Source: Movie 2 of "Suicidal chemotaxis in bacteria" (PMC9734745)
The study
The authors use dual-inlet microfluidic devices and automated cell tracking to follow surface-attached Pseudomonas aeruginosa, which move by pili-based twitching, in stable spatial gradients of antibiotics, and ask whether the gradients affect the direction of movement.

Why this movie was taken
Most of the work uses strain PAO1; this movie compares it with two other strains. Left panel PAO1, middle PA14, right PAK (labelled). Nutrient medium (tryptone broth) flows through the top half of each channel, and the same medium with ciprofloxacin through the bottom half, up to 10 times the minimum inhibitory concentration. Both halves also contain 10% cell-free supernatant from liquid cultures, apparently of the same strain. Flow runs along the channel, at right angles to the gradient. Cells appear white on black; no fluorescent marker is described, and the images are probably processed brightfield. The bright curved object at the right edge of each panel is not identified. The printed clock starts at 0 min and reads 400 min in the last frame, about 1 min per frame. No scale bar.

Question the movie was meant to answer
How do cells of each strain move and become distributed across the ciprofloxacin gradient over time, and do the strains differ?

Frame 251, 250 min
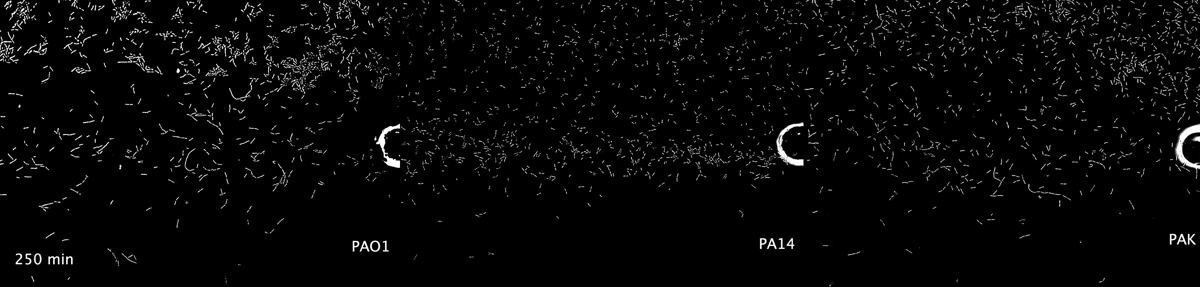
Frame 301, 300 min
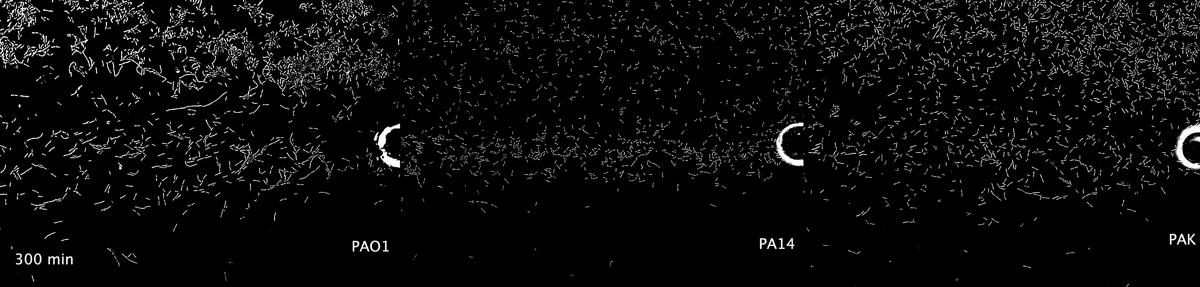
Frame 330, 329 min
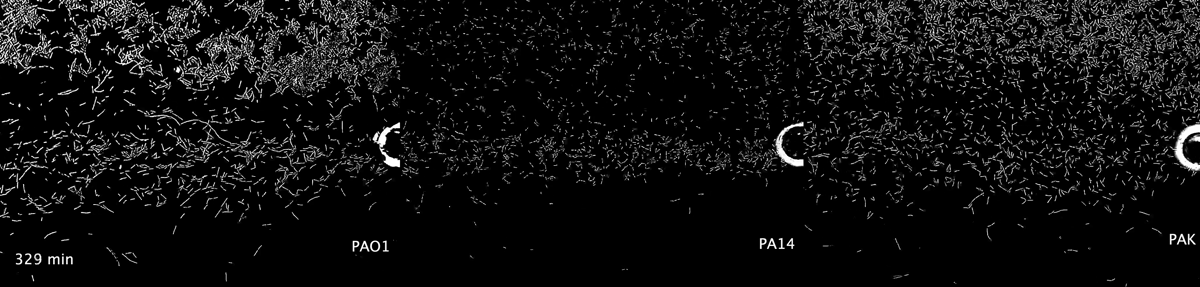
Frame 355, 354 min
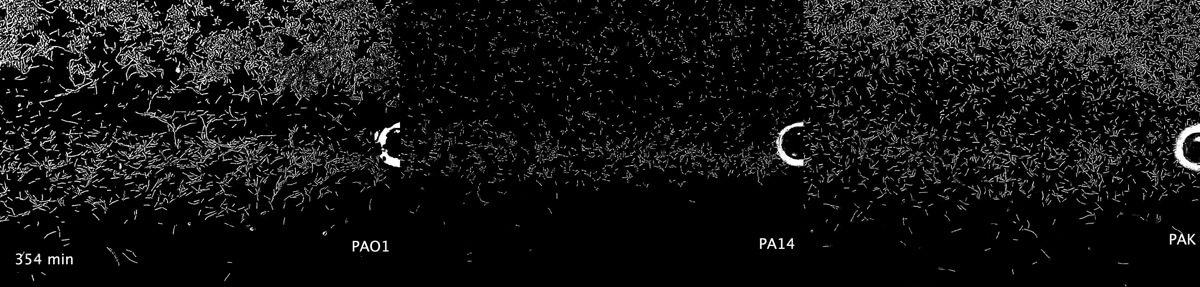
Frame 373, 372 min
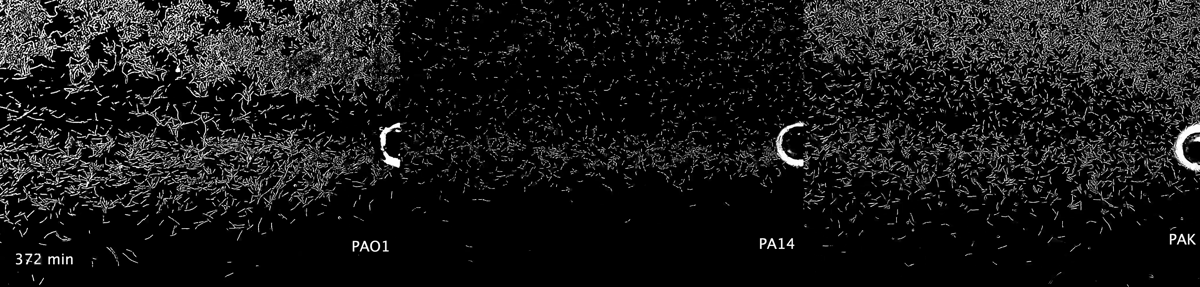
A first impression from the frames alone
PAO1 may switch from staying with its sisters to travelling across a narrow line parallel to the flow. On the drug-free side PAO1 sisters pack into groups that barely travel. Just beyond a fairly straight margin there is a persistently sparse strip whose short cells turn over and mostly head toward the drug. Beyond it lies a dense band where drug should be higher, so poor growth alone does not explain the gap. Beyond steering, low ciprofloxacin might change behavioural state, making cells leave the group, move more or detach above a threshold. A smooth gradient would then yield a sharp sessile-to-mobile border, an effect separate from directional bias.

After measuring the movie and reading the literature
Bacteria move more just past crowded groups' edge
In the antibiotic gradient, 67 of 83 tracked PAO1 bacteria in a thin sparse strip were clearly moving, mostly toward the drug, against 256 of 760 in the crowded drug-free groups beside it; what causes the contrast is untested, and a similar sparse strip forms with no antibiotic.

Several things the idea needs are missing. No uniform-dose or reporter experiment exists here, detachment was not measured, and the border is not sharp: motility climbs over some 25-35 px and fits do not fix a width. Sisters parted further in 6 of 8 strip divisions against 11 of 29 in groups, too few to lean on.

What is seen is still clear. In PAO1 a sparse strip lies between packed drug-free groups and the midchannel band. Counting each track once, 67 of 83 strip tracks were moving against 256 of 760 in the groups; with few neighbours, 47 of 58 against 49 of 159. Of strip movers, 60 of 67 headed toward the drug, of group movers 138 of 256. Pixel persistence, which needs no tracking, agrees. Movement along the flow rises too, so steering alone is not enough.

The sparseness itself has an ordinary explanation. Coverage times drift is nearly flat across the margin and strip while coverage changes several-fold: cells are few where they travel fast. That test covers trackable cells only.

The motility contrast has two histories. In Movie 1 drug-free cells settled, from 53 of 70 moving to 367 of 1180, while strip cells stayed mobile, 23 of 33 to 247 of 321. In Movie 2 the groups barely changed, 43 of 115 to 256 of 760, and the strip rose from 7 of 18 to 67 of 83. The second history speaks against settling alone and keeps a drug-linked change alive.

Controls pull the other way. A supernatant gradient without antibiotic makes a similar sparse, low-persistence strip, though nutrients differ and its cells could not be tracked. Movie 4's ciprofloxacin panel shows no mobile strip, the complemented strain in Movie 3 only a weak one, and delta-pilG none.

The paper shows gap and band (Fig 2C, S11A), describes cells crossing between dense regions, and places the packed edge at about 0.5-2x MIC (S16). S4, the figure for this movie, plots bias only. I found no plot of moving fraction against position. The closest related behaviour is exploratory motility toward S. aureus products.

I put settling plus chemotactic transit at about 45% and a drug-linked change of state at about 25%. Uniform doses at matched cell density would separate them.

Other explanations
A. Drug-linked change of state above some level, added to steering (first reader, broadened): about 25%. FOR: in Movie 2 the strip rose from 7/18 to 67/83 moving while groups stayed near a third; contrast holds with few neighbours (47/58 vs 49/159), and |dx| rises. AGAINST: in Movie 1 strip cells did not clearly speed up (23/33 to 81/99, medians 3.2 to 4.8 um); Movie 4 ciprofloxacin panel shows no mobile strip; a no-drug gradient makes a similar sparse strip; the paper puts the packed edge at about 0.5-2x MIC, not clearly a low dose. NEEDED, cannot be run: uniform low doses without a gradient, a reporter.

B. Steering alone with constant motility: about 5%. FOR: flux test explains the density dip. AGAINST: moving fraction 81% vs 34%, and |dx| about threefold higher.

C. Jamming or tracking bias in dense groups as sole cause: about 10%. FOR: dense groups are hard to segment. AGAINST: few-neighbour cells and pixel persistence agree.

D. Sorting (movers leave the groups, slow cells stay and multiply): about 10%. Not separable here.

E. Growth inhibition alone: <5%. Gives a packed edge, not the dense band beyond or directed movement.

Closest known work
Nearest: PMC9734745 (source, opened): gap, band, bias, margin near 1x MIC and persistent motility in drug. Left as new: the position-dependent moving fraction and its history, in PAO1 only.
PMC6910820, Limoli 2019 (opened, passages): P. aeruginosa leaves groups as faster, directed single cells toward S. aureus secreted factors. Same: group-to-single-cell change. Differs: other species' products, no antibiotic gradient or spatial margin.
PMC11371657 (opened, passages): twitching chemotaxis to succinate by spatial sensing, mean speed about 0.2 um/min. Differs: nutrient; no packed/mobile margin in passages read.
PMC6615863 (abstract only): high and low c-di-GMP surface subpopulations; possible mechanism, untested here.

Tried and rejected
Sharp-step fit: width unstable, R2 low. Growth-minus-drift balance: too noisy. Division-pair separation: 8 vs 29 pairs, suggestive only. Tracking in the no-drug strip at 3-min sampling: too few tracks. My first draft said drug-free slowing makes the border; per-track counts support that in Movie 1 but not Movie 2, so it was narrowed. PA14 and PAK persistence is low everywhere, so not compared in absolute terms; no motility claim is made for them.

